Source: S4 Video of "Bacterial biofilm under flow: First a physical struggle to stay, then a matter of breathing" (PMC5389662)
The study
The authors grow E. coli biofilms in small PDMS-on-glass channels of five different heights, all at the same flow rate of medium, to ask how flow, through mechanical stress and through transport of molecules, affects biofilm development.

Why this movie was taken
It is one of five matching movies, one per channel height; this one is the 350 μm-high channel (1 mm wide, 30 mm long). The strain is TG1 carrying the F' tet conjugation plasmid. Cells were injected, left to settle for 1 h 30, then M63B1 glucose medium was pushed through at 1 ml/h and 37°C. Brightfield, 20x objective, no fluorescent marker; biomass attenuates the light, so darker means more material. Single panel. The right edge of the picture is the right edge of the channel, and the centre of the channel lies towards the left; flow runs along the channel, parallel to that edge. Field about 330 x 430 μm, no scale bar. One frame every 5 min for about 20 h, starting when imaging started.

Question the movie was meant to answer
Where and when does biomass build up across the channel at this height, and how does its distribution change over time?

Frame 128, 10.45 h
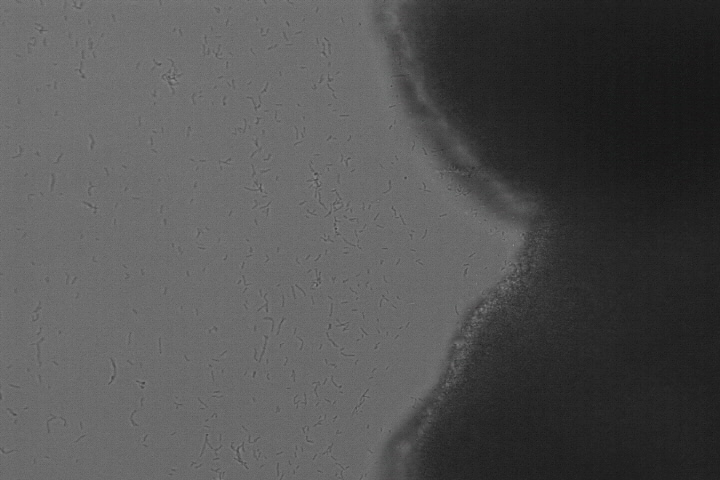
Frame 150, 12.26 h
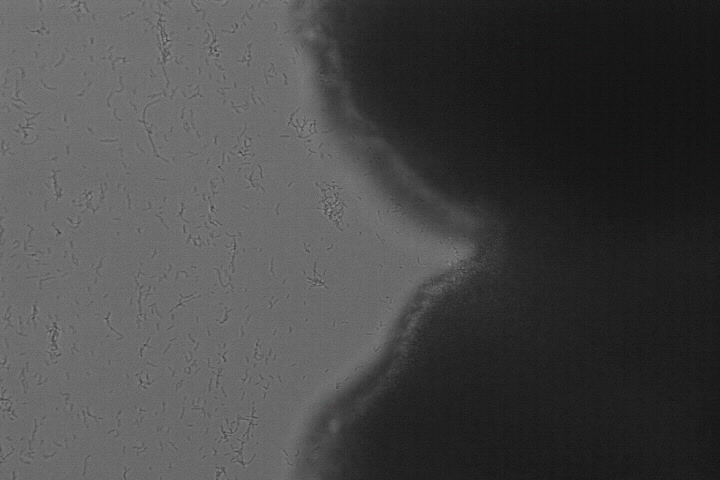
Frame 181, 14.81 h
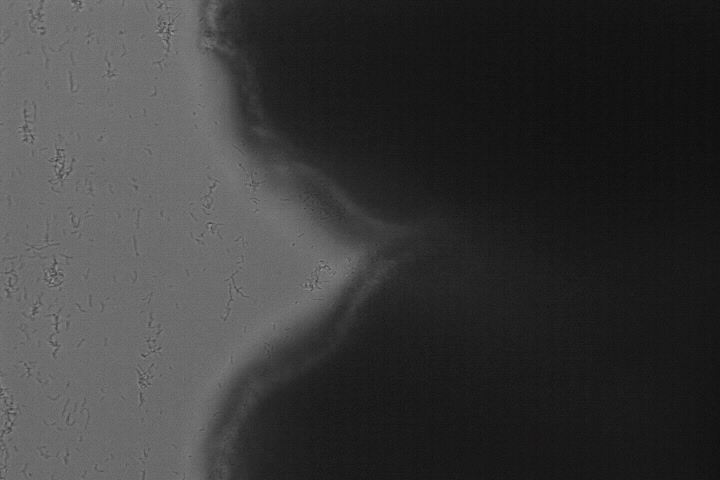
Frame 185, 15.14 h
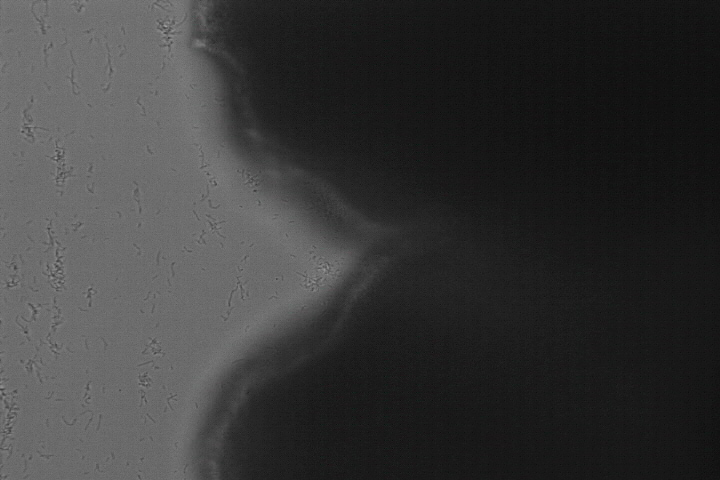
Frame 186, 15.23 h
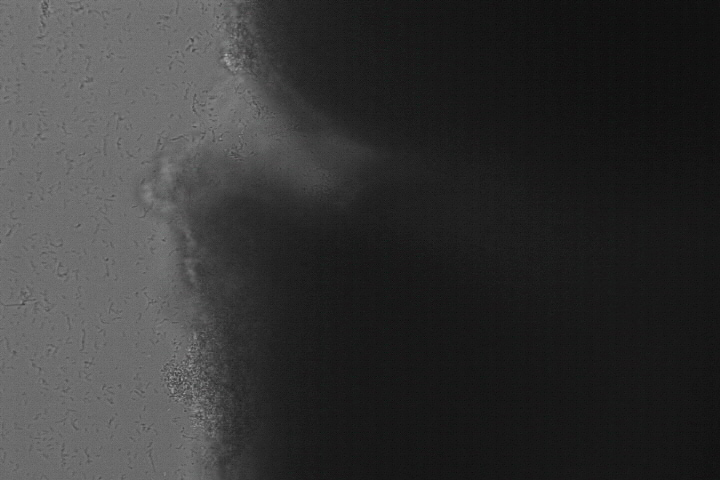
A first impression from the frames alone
Floor clusters line up in streamwise files at similar lateral spacing. Frames: from about 11.9 h, and most clearly at 13.7-15.1 h, tangles and microcolonies lie one behind another in two or three narrow files parallel to the channel. Floor between the files holds mainly single rods. The files keep roughly the same distance from the wall for about 3 h while their member clusters change, and in the close-ups adjacent files are roughly 50 µm apart (my estimate, no scale bar). Known: cells shed from a colony travel along streamlines. Inference: each cluster may seed or shelter the next one downstream, so the files record self-seeding. Spanwise flow structure or surface texture could also set the spacing. The notes mention tangles drawn out along the flow but not files of separate clusters.

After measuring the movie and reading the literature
One bacterial cluster lengthens downstream; no regular lanes
Clumps on the channel floor look lined up along the flow, but their alignment is not clearly beyond chance and their spacing is uneven; in this single movie one clump of about eleven stretched markedly downstream from a fixed rear end.

The reader saw clusters on the channel floor lining up along the flow in evenly spaced files and suggested that clusters seed those downstream. The alignment is visible, but little of that survives measurement.

First, what went against it. When each cluster is moved only 30 px sideways, keeping the gradient across the channel, none of 14 frames is unusual, though the same test finds artificially planted files. Different stretches along the flow do not share the same columns. Large-cluster centres align beyond chance in 2 of 10 frames. The main gaps are unequal, about 29 and 51 um. At frames 161-185 new material appeared slightly more often upstream of old material than downstream, the opposite of self-seeding.

What remains: two or three clusters do sit in line near x=57 px and a weaker group near x=143. Thrown anywhere on the floor without overlap, intact clusters would be less concentrated into columns than the real ones from frame 166 on (6 of 6 frames), not before (0 of 4 at 145-162). The pattern vanishes within one frame interval at 186, when the biofilm is rearranged, which argues against scratches.

The members mostly persist. The clearest file is partly one structure: its upstream end stays near row 355 while its downstream end advances about 63 um in 3.3 h, flow being up the picture. It is the only one of 11 tracked clusters with so large an advance and a fixed rear. Across clusters the downstream edge gained more in 9 of 11, 7 of 11 or 7 of 9, depending on threshold, a weak majority. The floor-wide downstream bias is clear before frame 145 but not within the finding's window.

So the files are best read as a few persistent clusters on a thinning floor, one of them spreading downstream. Whether that is growth, redeposition or sliding is untested: frames are five minutes apart and cells are unmarked. The sister movies cannot test it.

The paper describes an advancing front and no steady initial attachment above about 11 mPa; its 350 um kymograph shows isolated persistent marks without comment in the caption. Downstream attachment of daughters beside founder clusters is known in Caulobacter, and downstream relocation is modelled for Vibrio. What is left as new is one E. coli cluster in one movie.

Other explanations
Self-seeding between separate clusters (reader's view), about 0.15 as cause of most files. Against: at 161-185 newly appeared pixels were denser upstream than downstream at 5-50 px (1.23-1.31 versus 0.83-0.93) and about equal at 50-200 px; at 146-160 the direction was mixed; only at 100-145 was the excess downstream at 12-50 px. The third member of the x=57 file (y 150-200) was present separately from about frame 118.

Chance alignment plus gradient alone, with no biased extension, about 0.15: fits checks and the unequal gaps; does not explain the 1 strip with a fixed upstream end.

Surface texture or scratches, about 0.03: late profile does not match frames 1-10 (r -0.27 to 0.04), weakly matches 20-60 (0.22-0.35), and is gone after 186. Bare glass was never imaged, so not excluded.

Spanwise flow structure, about 0.02: no regular spacing; the paper finds laminar rectangular-channel flow even with biofilm in its other channels. Flow around these lobes was not measured.

Camera stripes: segmented objects are resolved rods; under 0.01.

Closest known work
Nearest opened: PMC6554397, Caulobacter under flow: daughters may attach immediately downstream of the mother or wash off; strong flow gives discrete clusters from single founders. Same: persistent clusters, local downstream attachment. Different: species, holdfast and curved cells; no files in the passages read. Left as new: only one F-plasmid E. coli cluster in one movie with a fixed upstream end and a measured extension of about 19 um/h.

PMC5901778 (opened in passages): V. cholerae experiments and a model in which detached cells relocate only downstream. Different: lineage patterns towards confluence, no files in passages read.

PMC13534694 (opened in passages): Shiga toxin-producing E. coli chains stay attached, break under shear and release pieces downstream while solitary cells detach. Different: EibG adhesin, other strain.

Listings only, not opened: PMC10076315, PMC5371073 (F pili and biofilm), PMC5856753 (polar adhesion and E. coli microcolony shape).

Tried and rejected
A null that let clusters overlap was biased (row p near 1); replaced by a non-overlapping one. Equal spacing: rejected, gaps about 29 and 51 um. Changing members: rejected, mostly the same clusters. New clusters appearing downstream: not supported, upstream excess at 161-185. Strip-wise asymmetry was null and noisy; redone by tiles and by cluster, neither of which is strong in the finding's window. Asymmetry windows after frame 186 gave the opposite sign but the front enters the strip there, so they were not used.

